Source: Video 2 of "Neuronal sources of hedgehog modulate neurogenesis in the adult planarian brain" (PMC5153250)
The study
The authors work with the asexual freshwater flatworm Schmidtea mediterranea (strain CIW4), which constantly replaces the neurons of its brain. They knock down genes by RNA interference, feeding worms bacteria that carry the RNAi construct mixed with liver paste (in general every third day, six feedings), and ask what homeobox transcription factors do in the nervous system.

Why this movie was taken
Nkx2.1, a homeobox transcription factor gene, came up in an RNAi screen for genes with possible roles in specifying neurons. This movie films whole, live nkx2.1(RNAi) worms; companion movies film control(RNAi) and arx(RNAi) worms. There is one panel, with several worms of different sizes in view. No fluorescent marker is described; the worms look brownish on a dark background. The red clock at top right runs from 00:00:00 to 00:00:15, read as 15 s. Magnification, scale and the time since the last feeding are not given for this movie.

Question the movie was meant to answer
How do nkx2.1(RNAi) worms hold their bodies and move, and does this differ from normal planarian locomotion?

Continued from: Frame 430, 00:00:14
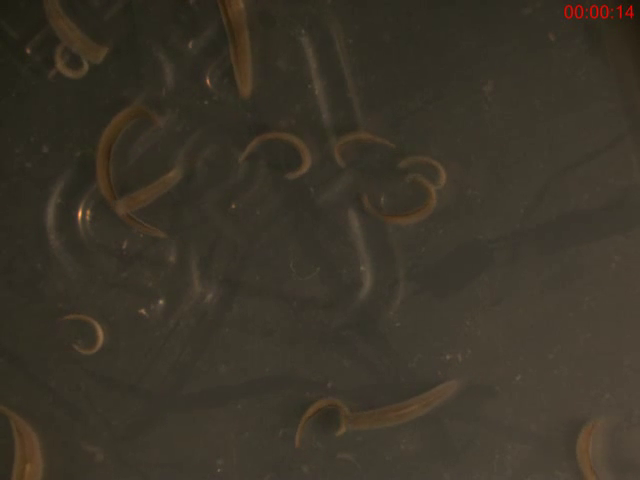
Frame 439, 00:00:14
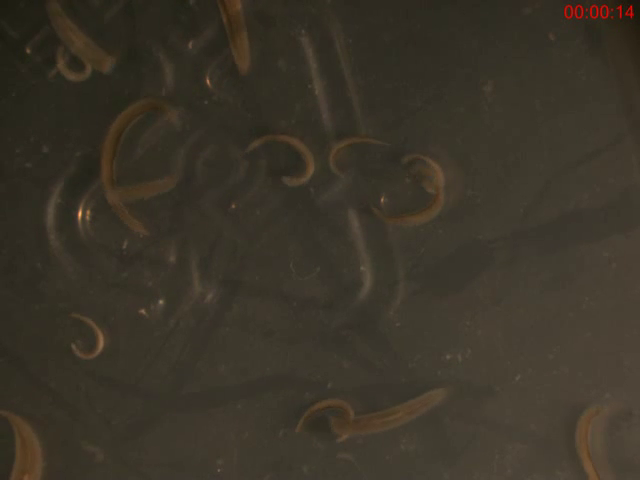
The curved worms keep circling at nearly constant curvature, as expected if inner-side muscle stays shortened while cilia propel them. The arched worm's leading end moves on around its curve as its tail draws in by a similar distance. The isolated C-shaped worm and the small hooked worm turn the same way, again without an inching wave.

The flat worm lying across the arched worm's rear pivots: the end on the arched body shifts with that body while its free end swings the opposite way. It is probably being dragged by contact, though steering is possible.

The upper arc and the lower arc still circle oppositely to these, and the lower one now slides across the blunt-ended worm until they resemble one C. At the dish's lower side, a flat worm glides straight into a hooked worm's bend, and both keep moving. Propulsion and flattening are therefore still available in some worms; the neuronal cause remains inference.

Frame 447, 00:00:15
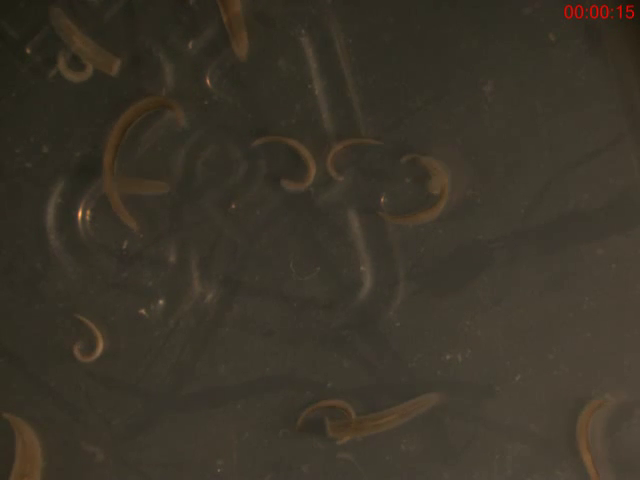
The worms end the movie still propelling themselves while body-wall muscle keeps many of them bent. The arched worm draws in its tail and hooks its leading end further over. The small hooked worm also rolls its front inward as its tail follows. The isolated C-shaped worm tightens its curl again with nothing touching it, as expected if inner-side muscle tone fluctuates around a lasting bias. The upper arc still circles oppositely.

The flat worm across the arched worm's rear keeps pivoting, its overlapped end moving with the arched body, which supports dragging by contact. At the dish's lower side, the other flat worm pushes its blunt front across the hooked worm and into its bend, staying broad and straight.

Across the movie, sustained bending and partial loss of flattening coexist with smooth gliding, so posture appears more affected than propulsion. Gliding worms in the companion control movie stay flat and nearly straight, which supports an nkx2.1 effect, although lighting and crowding differ; a missing neuron class remains inference.

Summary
Planarians normally glide flat on ventral cilia, while body-wall muscle under neural control sets posture and steering. In these nkx2.1(RNAi) worms propulsion and posture come apart. At 0 s most animals, large and small, are already bent into arcs or hooks, and many are narrow, probably tipped onto an edge. The isolated C-shaped worm slides around its own curve about once every 7 s and the large arched worm about once every 9 s, tail following front, without visible inching waves; by 3 s each opens the opposite way. The bend is adjustable: the isolated worm coils to almost a ring at 8 and 12 s and reopens. Flattening can also return. At 4–6 s the follower broadens at the front and a twisted waist passes back into its tail, the order in which a control worm rights itself; the eyespot-bearing worm (1–3 s) and the worm at the side (8–13 s) also flatten, front before rear. A broad worm hooks near the arched worm at 8 s, crosses it at 9 s and straightens by 13 s. At 15 s the arched and isolated worms still circle, while another glides flat and straight. Sustained, fluctuating muscle shortening on one side explains this best, but muscle activity and cilia are inferred.

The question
Largely yes for posture. Many nkx2.1(RNAi) worms hold C-shaped, often edge-on postures and circle, whereas control worms glide flat and nearly straight. End-to-end distance is 0.90–0.96 of body length in measured controls, but about 0.2–0.6 in the isolated worm and about 0.5 in the arched one. The isolated worm shows this best (0, 3, 6, 9 and 15 s), because nothing touches it; the arched worm supports it, though neighbours cross it around 7, 9 and 14–15 s. Smooth displacement suggests that ciliary gliding is largely spared, since planarians that cannot build cilia only inch along by muscle contraction [PMC4799839]. Speed cannot be compared, because the control movie has no clock. The phenotype varies: straight worms appear at 3, 6 and 15 s, and some recover flatness. Crowding, lighting, handling and possible position at the water surface differ or are unknown, each condition has one movie, and nothing here identifies the affected neurons.

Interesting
1. The arched worm is about two and a half times as long as the isolated one, yet both bend to about half their length end to end and turn at similar rates (about 9 and 7 s per turn). Bend angle may be set relative to body length. Confidence is low to moderate. Track midlines and speed against size in control and RNAi worms.

2. Individual worms largely keep their turning sense, yet neighbours circle oppositely (the arched worm versus the long hooked worm, throughout). If circling worms lie edge-on, their bend is dorsal–ventral, so the sense may follow which edge is down. I am moderately sure of the opposite senses, but not of the cause. Film single worms in uniform light, from below and from the side, to see which face is concave and whether handedness persists after righting.

3. Flattening returns from front to back (the follower, 4–6 s; the worm at the side, 8–13 s), much as in a righting control worm, while other worms stay curled. The righting programme may be intact but started or completed too rarely. Confidence is moderate for the sequence and low for the cause, since the uppermost face is mostly unseen. Turn single control and RNAi worms over, time each stage of righting, and check muscle fibres, cilia and neuron classes by staining.

